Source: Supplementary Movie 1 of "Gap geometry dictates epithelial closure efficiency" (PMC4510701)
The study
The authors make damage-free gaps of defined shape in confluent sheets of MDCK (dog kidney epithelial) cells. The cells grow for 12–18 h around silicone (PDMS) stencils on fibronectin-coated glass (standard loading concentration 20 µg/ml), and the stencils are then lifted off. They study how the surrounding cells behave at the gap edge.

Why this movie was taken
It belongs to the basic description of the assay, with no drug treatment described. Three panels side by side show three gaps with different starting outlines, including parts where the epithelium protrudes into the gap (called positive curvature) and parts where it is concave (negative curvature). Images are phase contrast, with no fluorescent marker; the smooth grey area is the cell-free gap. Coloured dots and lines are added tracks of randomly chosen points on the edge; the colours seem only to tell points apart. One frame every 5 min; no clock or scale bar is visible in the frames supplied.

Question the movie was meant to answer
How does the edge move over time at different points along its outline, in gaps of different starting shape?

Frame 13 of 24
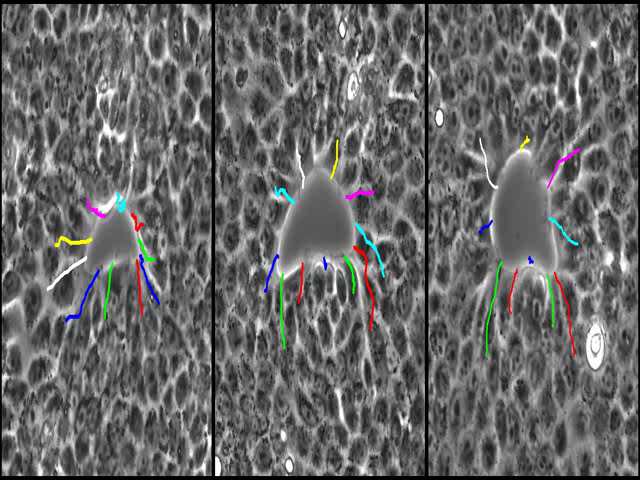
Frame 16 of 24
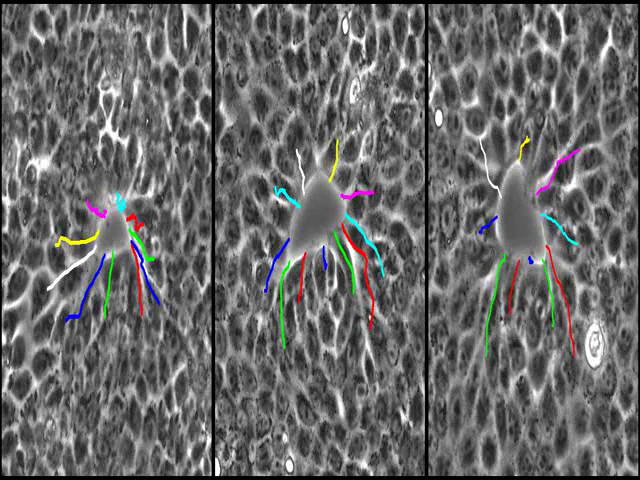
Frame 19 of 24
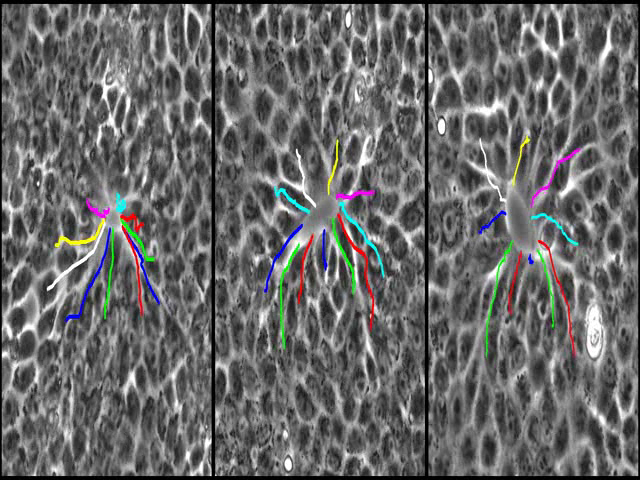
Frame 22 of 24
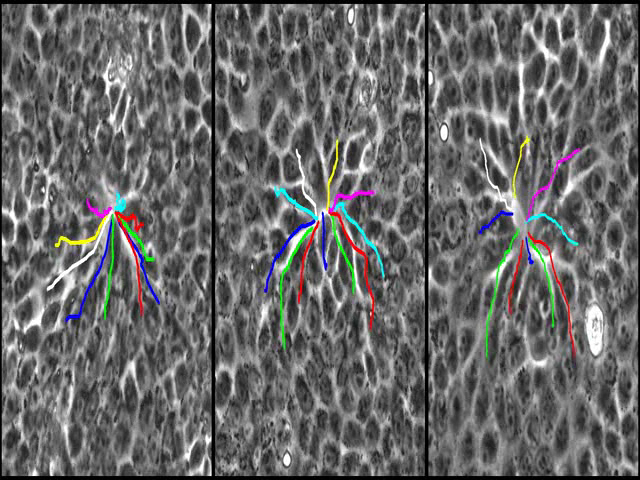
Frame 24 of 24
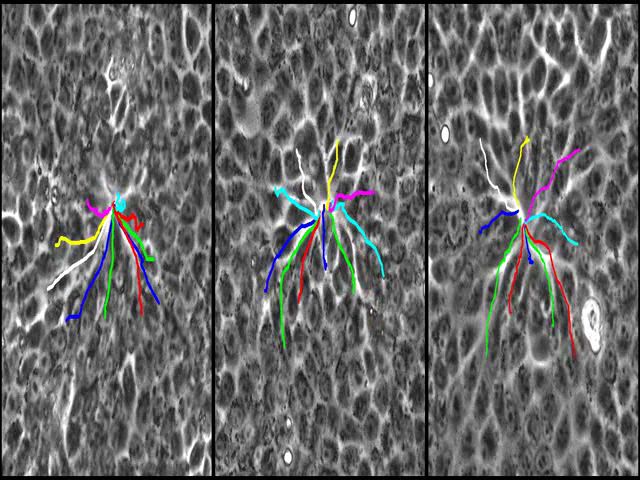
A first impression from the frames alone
Tissue far behind the rectangle's upper end appears to be recruited late and fairly abruptly. Seen: a small bright body several rows behind the edge stays nearly in place, with only slight wandering, through about frame 16, then moves steadily toward the gap through about frame 22. A large refractile body below the gap also ends nearer the gap, so the two move toward each other, which whole-image drift cannot explain. Inference: the late movement overlaps the rectangle top's late advance and the transverse bright line, as if pull reached the deep rows only after the border became sharply concave or local slack was used up. The body may be loosely attached, so it is only a provisional tracer.

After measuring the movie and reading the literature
Bright speck slips over already moving cells
In one closing gap, a bright speck beside the gap starts moving late, but all 15 tissue patches measured around it had started earlier, so the speck slid over the sheet and is not evidence that distant tissue was suddenly recruited.

What came out against this reading first: deep tissue off the upper left corner does move later than elsewhere. Only 3 of 11 windows there had completed 40% of their motion by frame 15, and a few windows nearest the body moved with it until about frame 10 or retreated slightly in frames 13-16. No independent gap with a comparable tracer was available, and forces could not be tested.

The question is whether cells far behind the rectangle's upper end are pulled in abruptly late in closure. The evidence offered was one bright body, so the needed test is whether the body moves with the cells beside it.

The body's late run is real: about 20 px toward the gap from frame 15 to 24, after an advance of 5 px and a retreat of 6 px. Its stated position misleads. The movie is squeezed about twofold horizontally compared with Fig. 1b, so it lies mainly beside the upper left corner.

The cells next to it behaved differently. All 15 windows that passed tracking moved inward, none started at frame 13 or later, and 11 of 15 had done at least 40% of their motion by frame 15; the same fit dates the body's start to frame 15. The body fell 14.5 px behind its neighbours and then caught up to within 1 px. At frame 15 it jumps while the panel does not. This shows slippage. That it is tethered debris or a dead cell, and why it slipped, is inferred; a thin line to the upper left is suggestive.

Across three deep regions, 1 of 34 windows had a late onset. Above the top, 12 of 15 and at the upper right 7 of 8 were already 40% done by frame 15. The upper left is the exception, but its rise is gradual. Tissue beside the top edge does speed up late (1 of 6 windows 40% done by frame 15; row y110) as that edge advances; this is near tissue and poorly sampled.

The source paper plots the edge and gap area, not tissue behind it (Figs 1, 5, 6; Supplementary Fig. 1). The nearest paper opened, PMC5990758, describes delayed followers and backward waves in MDCK strips. Nothing here is established as new beyond that.

Conclusion, for this one body in this one gap: the late start is a property of an unreliable marker (about 0.9). Abrupt late recruitment of deep tissue is not supported.

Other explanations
1) Late and abrupt recruitment of deep tissue (first reader), about 0.04. FOR: the body; late-weighted deep upper-left tissue (3 of 11 at least 40% done by f15); y30 row 0.42 to 0.77 px/frame late. AGAINST: 1 of 34 deep windows with onset f13 or later; 12 of 15 above the top and 7 of 8 upper right already at least 40% done by f15. 
2) Gradual, later movement of the deep upper-left corner only, about 0.5 as a description, cause untested. FOR: 3 of 11, median 1.0 px at f10 and 11.9 px at f24. AGAINST as a general effect: not seen in the other two deep regions, and only 11 of 21 arch and 8 of 25 half-moon windows moved inward by over 4 px at all, with 0 of 11 and 1 of 8 late onset. 
3) Late speeding-up of tissue beside the top edge as that edge advances, about 0.7. FOR: y110 row, mask top y 147, 155, 167, 202 at f1, 8, 14, 19. AGAINST: only 6 of 10 tracked; y90 row erratic (1.07/-0.32/1.18). Does not explain the body. 
4) Drift or splice, about 0.02. AGAINST: no step in panel medians at f15. 
5) Tracking error, about 0.04. FOR: texture changes, overlapping windows. AGAINST: forward-backward closure, nuclei followed by eye.

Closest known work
Nearest opened: PMC5990758 (passages): MDCK strips, velocity waves travel backwards from the front, followers polarise after a delay (tau_p about 15 min in the model). Same: followers later than the front in MDCK. Differs: long strips over hours; here there is no abrupt deep onset, only gradual late-weighting in one corner, and no wave was tested. 
PMC4309897 (opened at passages): non-adherent gaps, tension remodelling in the surrounding sheet. Same: the sheet is drawn in. Differs: traction measurements, no late tracer. 
PMC4831833, PMC7235313 (abstract openings in searches only): confining geometry and edge speed; motility wave into the bulk. 
Left as new: nothing established.

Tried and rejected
Velocity by fixed row mixes tissue on all sides and was replaced by Lagrangian tracks. Unchecked Lagrangian tracks with correlations of 0.3-0.5 were replaced by forward-backward-checked ones. Large-body onset: segmentation too noisy. A bright body in the s9 FN 5 panel moves right to about f20 and back left to f30, but the tissue beneath was not tracked, so it is only a hint that such bodies wander. In s11 the largest blob at the top stays one object from f1 to f15 (y 17 to 21, x 169 to 180), but it lies at the panel margin and was not compared with tissue; my earlier statement that s11 blobs all change identity was wrong. Tests that could not be run: traction or monolayer stress, z-position or viability of the body, independent gaps with a comparable tracer.

